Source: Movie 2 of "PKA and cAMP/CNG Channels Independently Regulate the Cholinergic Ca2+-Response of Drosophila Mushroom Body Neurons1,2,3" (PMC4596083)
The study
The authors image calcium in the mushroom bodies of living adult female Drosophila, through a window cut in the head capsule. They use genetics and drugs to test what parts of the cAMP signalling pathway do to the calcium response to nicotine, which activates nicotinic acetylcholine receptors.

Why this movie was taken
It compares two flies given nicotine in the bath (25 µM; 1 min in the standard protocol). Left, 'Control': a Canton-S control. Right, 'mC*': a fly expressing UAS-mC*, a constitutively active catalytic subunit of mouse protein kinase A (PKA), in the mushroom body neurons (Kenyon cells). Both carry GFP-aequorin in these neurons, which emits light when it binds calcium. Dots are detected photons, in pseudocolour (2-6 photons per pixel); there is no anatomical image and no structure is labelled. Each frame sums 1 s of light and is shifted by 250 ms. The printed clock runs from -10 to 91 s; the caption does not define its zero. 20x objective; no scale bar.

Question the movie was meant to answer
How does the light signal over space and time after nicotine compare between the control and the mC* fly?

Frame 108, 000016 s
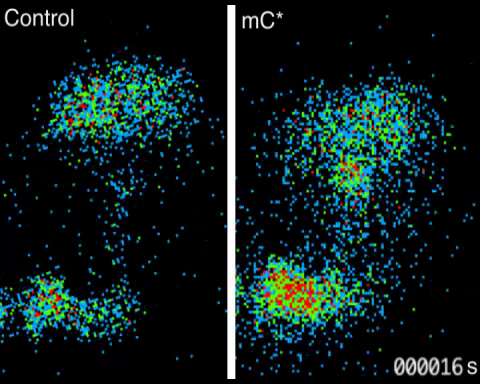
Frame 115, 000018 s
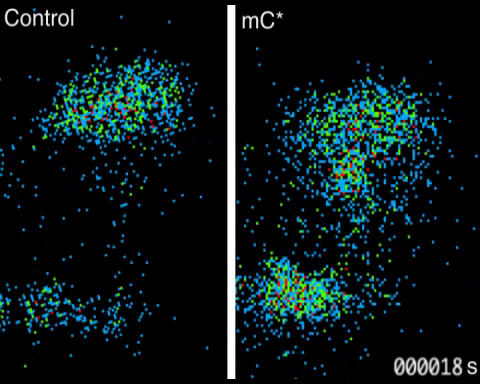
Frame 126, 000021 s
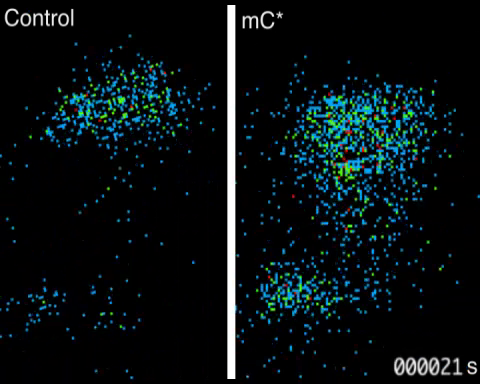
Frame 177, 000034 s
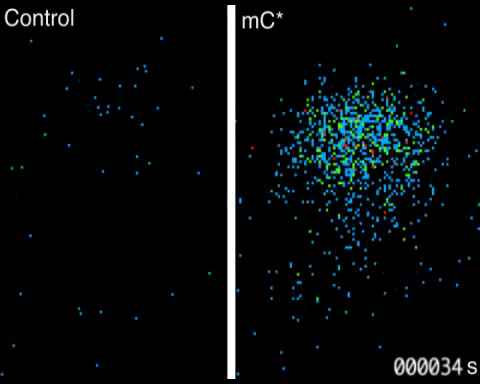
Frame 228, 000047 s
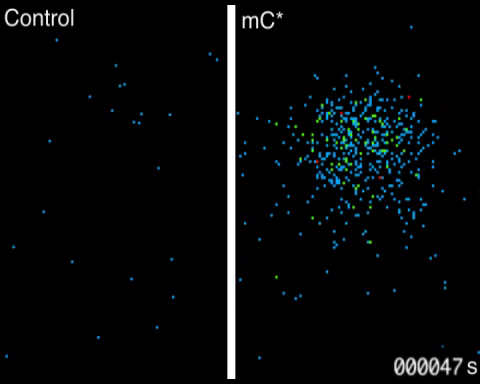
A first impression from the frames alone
The long mC* plateau may be a second phase in a partly different zone, not a slow tail of the first peak. Seen in frames: from about 13 to 16 s the fading mC* first domain is a skewed band, densest on the side away from the medial lobe, with a focus below it. By 21-24 s it has become a rounder, more centred, softer-edged dome, which stays dense to about 34 s while the lobes empty. Light on the lobe-arm side therefore seems to fill in while the rest fades. Inference: the early response hands over to a slower source, such as cell bodies at another depth or store/mitochondrial calcium. The notes say mC* has no late second zone. This redistribution could be the mC* counterpart of the control's late outer zone, stretched in time by PKA. A hand-off would mean PKA prolongs one compartment rather than slowing all clearance.

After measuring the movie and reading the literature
Active-PKA fly: one brain zone outlasts the rest
In the single fly filmed with permanently active PKA, the back of the mushroom body changes its light pattern: the upper outer edge and the stalk fade while the core stays nearly steady from about 18 to 34 s, with no clear sign of a new area lighting up.

This rests on one mC* fly. No other movie holds one, nothing marks calyx or cell bodies, and stores or mitochondria were not blocked, so compartment and cause are untested.

Nicotine lights the posterior mushroom body twice in the control: a dome at about 8 s, then an outer tilted band at about 14-20 s, assigned by the paper to calyx and cell bodies. The question was whether the long mC* glow is one region dimming or a second phase elsewhere.

The shape does change. Scaled maps at 13-16 and 28-34 s differ with chi2/df 3.57, against 0.95-1.28 for split halves of one window. But the lobe-arm side does not clearly fill in. It stays at 272-277 dots/s while the upper far band loses 23%, its corner 29% and the focus 39%. Of 125 small bins, 1 rises, 26 fall and 98 are flat; the same test finds 55 of 107 rising in the control's second phase. A crowding-corrected version gives 7 of 117 rising, so a small rise remains possible. The simplest account is a fading transient over a held, more central signal.

Exhaustion of the reporter does not explain it: bins that spent most light kept most (rho +0.70 above the focus, +0.24 overall).

Which compartment holds? At shared alignments the plateau resembles the control's first dome (r 0.88-0.93) more than its late band (0.44-0.69). Against this, the plateau differs from the fly's own onset beyond noise (chi2/df 2.89) and correlates as well with its own 13-16 s map. The reader's proposal, that the plateau is the control's late zone stretched, is therefore less likely but not excluded. A rim bump at 13-16 s (116 dots/s against 74 expected) has the timing of the control's second component, but its map matches that band poorly (best 0.525).

The generalisation that PKA prolongs one compartment fails as stated: the ten mC* flies also have longer lobe responses (193 s), and their mean posterior trace falls smoothly without a flat step. The plateau may be individual to this fly, or averaged out.

The paper already says that the mC* response is prolonged 'in the calyx' and that the second component merges. After all eight figures, what remains is the uneven fading in space in one fly. Separate calyx and soma regions in the ten recorded flies would decide it.

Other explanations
(a) One region simply dimming: disfavoured, chi2/df 3.57 vs split-half floor 0.95-1.28. About 8%, since colour decoding is imperfect.

(b) Hand-over to a newly rising source: 1 of 125 bins rises, but 7 of 117 in the uncalibrated occupancy version, and a source that cancels the decay would be invisible. About 20%.

(c) The held signal is cell bodies, i.e. the control's late zone stretched: poorer shape match at shared alignments, but tilt differs between flies and somata surround the calyx. About 30%; overlaps with the best explanation, since only the label differs.

(d) Aequorin exhaustion where most light was spent: tested by spent light (4-13 s) against fraction kept. Above the focus rho = +0.70 over 84 bins, whole domain +0.24 over 153: the opposite sign to exhaustion. Correction of my earlier draft: the corner does not lose proportionally most; from 13-15 s the focus keeps 0.28, corner 0.33, lobe-arm 0.63. Exhaustion in the clipped focus remains possible. About 8% as main cause.

(e) Display clipping: affects the early peak and focus; the rim ratio survives occupancy correction. About 5%.

(f) Scattered lobe light: the skew lies farthest from the medial lobe; unlikely (inference).

(g) Motion or drift: centroid moves 1-3 px; unlikely, <5%.

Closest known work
Nearest: PMC4596083, the source (opened). Same: prolonged mC* response 'in the calyx', second component merged into the first decay. Left as new: in one fly, the tail has a different spatial shape from the 13-16 s signal and its core is flat for about 15 s.

PMC5960692 (opened, passages): wild type, odours, GCaMP; KC somata have the largest fraction of prolonged responses, more than KC dendrites. Same: compartments differ in persistence. Differs: points to somata rather than calyx; no PKA manipulation.

PMC1803028 (opened, passages): same reporter and nicotine (100 uM); fast calyx/cell-body transient, later thapsigargin-sensitive secondary rise in the lobes up to 15 min later. Differs in place and time scale.

PMC3226658: search hit only, not opened.

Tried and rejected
Fill-in: 1 of 125 bins up, with a positive control of 55 of 107.
Aequorin exhaustion: wrong sign, rho +0.70 and +0.24.
Moments (centroid, width, skew): too blunt to show the change.
Plateau as the control's late band: worse match at shared alignments, not excluded.
Rim bump as the control's band by shape: the match is poor; only timing supports it.
'PKA extends one compartment only': dropped, since the lobes are prolonged too.
Pixel proof that the movies share a control: inconclusive, best r 0.58-0.59.
A drop in frame-to-frame change near frame 265 and a dark spot in the late dome were not pursued.

